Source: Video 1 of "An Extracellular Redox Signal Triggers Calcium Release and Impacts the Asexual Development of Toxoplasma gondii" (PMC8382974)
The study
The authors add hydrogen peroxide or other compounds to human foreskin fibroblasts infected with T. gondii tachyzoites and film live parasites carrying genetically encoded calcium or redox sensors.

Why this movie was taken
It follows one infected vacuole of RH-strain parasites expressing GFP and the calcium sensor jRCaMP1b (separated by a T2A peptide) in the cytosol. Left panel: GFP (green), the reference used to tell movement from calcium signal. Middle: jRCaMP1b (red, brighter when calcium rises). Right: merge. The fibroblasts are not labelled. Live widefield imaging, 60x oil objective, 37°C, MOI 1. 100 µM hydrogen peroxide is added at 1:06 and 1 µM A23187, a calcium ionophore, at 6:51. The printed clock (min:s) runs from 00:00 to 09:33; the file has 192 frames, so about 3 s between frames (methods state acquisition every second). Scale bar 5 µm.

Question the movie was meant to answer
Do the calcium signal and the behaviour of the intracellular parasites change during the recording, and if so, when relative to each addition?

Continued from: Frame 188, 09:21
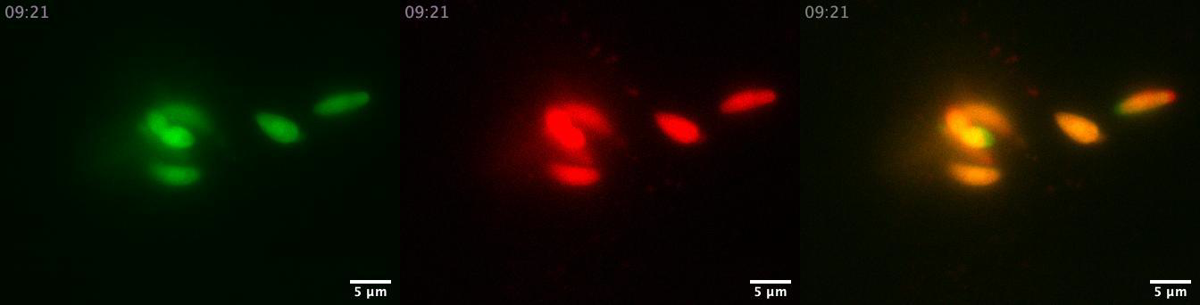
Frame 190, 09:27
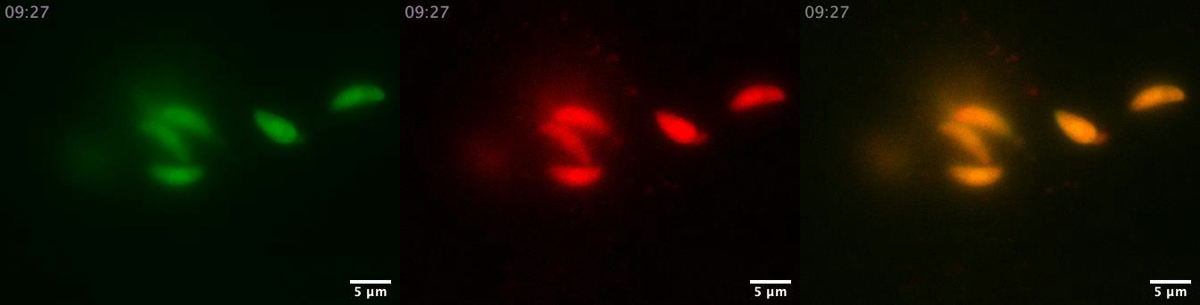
The tachyzoite that was gliding through the remnant now leaves the focal plane, uncovering a slender parasite it had overlain. It shortens to a compact oval at the remnant's outer edge by 09:24, then disappears by 09:27 as haze spreads just beyond that edge. Both channels lose it together while its neighbours keep their shape, so it probably glided steeply up or down rather than lysed. A second blurred spot farther out, opposite the escapers, is probably the lower parasite that left around 09:18, which supports departure over lysis.

The leading escaper advances almost 2 µm by 09:24, bends into a crescent and stops. Its companion's body stays in place, but the faint nub at its outer end becomes a narrow sensor-bright tip by 09:27, with a faint GFP-only fringe behind. It is starting to move, perhaps squeezing its apical end through a tight opening. The upper parasite also shifts slightly, while the lower crescent rests.

The resting crescent, the companion and the leader have nearly the same jRCaMP1b signal relative to GFP, so pausing does not mean lost calcium. The uncovered parasite is dimmer in both channels, which focus explains better than falling calcium.

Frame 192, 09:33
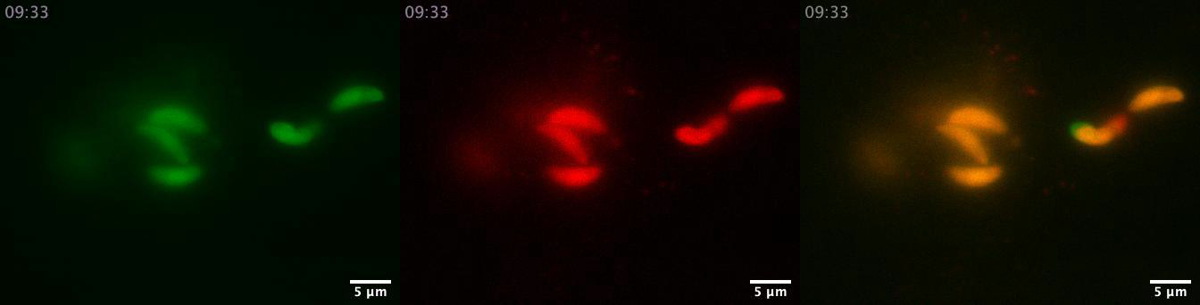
The trailing escaper, the first parasite to move out of the rosette, now drives forward through what is probably a fixed, narrow opening. Its thin tip lengthens by about 1 µm by 09:30, leaving a waist between the slim front and the plump rear. The front then advances about 2.5 µm by 09:33, widening as the rear narrows and follows. The waist stays in nearly the same place while the body passes through it, which favours a constriction over a cell tilting through focus, although bending contributes to the S-shape. The sensor-only front and GFP-only rear confirm forward movement. The barrier could be host membrane or cortex, but it is unlabelled.

The leader and lower crescent rest, and the other two remnant parasites barely shift. With almost no sensor saturation left, resting remnant and escaped leader show nearly equal jRCaMP1b relative to GFP, about twice the level just before A23187.

Over the whole recording, jRCaMP1b drifted slowly upward from before peroxide, with no motility and no distinct response to it. A23187 brought a surge within about 12 s, cell reshaping after 40–50 s, clear movement after about 80 s and dispersal after about two minutes. The order fits calcium acting upstream of motility, with each parasite timing its own departure; three remain clustered when recording ends.

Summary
Tachyzoites hold cytosolic calcium low by pumping it into stores and out of the cell. In other work, a rise activates kinases that drive microneme secretion and actomyosin gliding, leading to egress. Here, about eight visible parasites rested in a compact rosette. jRCaMP1b drifted slowly upward relative to GFP in all of them, already before peroxide at 01:06, and levelled by about 05:24 without movement. The drift did not clearly steepen at the addition, so this vacuole shows no distinct calcium response to peroxide.

A23187 at 06:51 overwhelmed calcium removal: jRCaMP1b rose clearly by 07:00 and saturated most of the display by 07:03. Parasites became slender and distinct around 07:30–07:42, moved clearly from 08:12–08:15 and pulled the rosette apart by 08:27. Gliding reached about 1 µm/s by 08:51. Two parasites lay clear of the group by 09:12, three others left the focal plane, and three remained clustered at 09:33. Each started and paused separately. Vacuole and host membranes were unlabelled, so complete egress is likely but unproven.

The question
Yes, both change, but the clear changes follow the ionophore. Before and after peroxide, jRCaMP1b climbs gradually (about 7% per minute relative to GFP before 01:06, about 9% just after, then slowing) and the parasites stay still. After A23187, the signal surges within 9–12 s (07:00–07:03); reshaping follows after 40–50 s, clear movement after about 80 s (08:12–08:15), and dispersal at about 1.5–2.5 min (08:27, 09:12, 09:33).

The movie answers the timing clearly for this vacuole, but the causes only partly. A small peroxide effect could hide in the drift, there is no untreated control, and peroxide may have primed the ionophore response. The result is not general: in the study's low-MOI companion recording, the same dose of peroxide alone was followed by the same kind of drift, then a surge about 90 s later and egress. In that recording too, the drift began before the addition. Why this vacuole did not surge is unknown.

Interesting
First, motility is staggered despite a shared calcium surge: some parasites glide while neighbours rest (08:27–09:33). In the late frames, where the sensor is no longer saturated, resting and escaped parasites have almost the same jRCaMP1b relative to GFP, about twice the pre-ionophore level. Differences in calcium at that stage therefore do not explain who moves; thresholds for kinase activation, secretion or detachment might. I am confident of the staggering, less so of the cause. Imaging with markers for conoid extrusion and residual-body links would test it.

Second, the trailing escaper's waist stays nearly fixed while its body passes through (09:27–09:33), and the leader looks pinched at 09:15. They may squeeze through small openings in host membrane or cortex. I am moderately sure; bending or tilting could mimic this. Fast 3D imaging with labelled vacuole, host membrane and actin would decide.

Third, GFP brightens by about 20% as calcium surges (07:03–07:15), then fades until about 07:45. A23187 exchanges calcium for protons, so a brief alkalinisation is possible. In the companion peroxide recording, GFP brightens only slightly at the surge but fades afterwards too, so the fading need not depend on the ionophore. I am unsure, since focus and bleaching contribute. A ratiometric pH sensor and a pH-insensitive reference would test it.

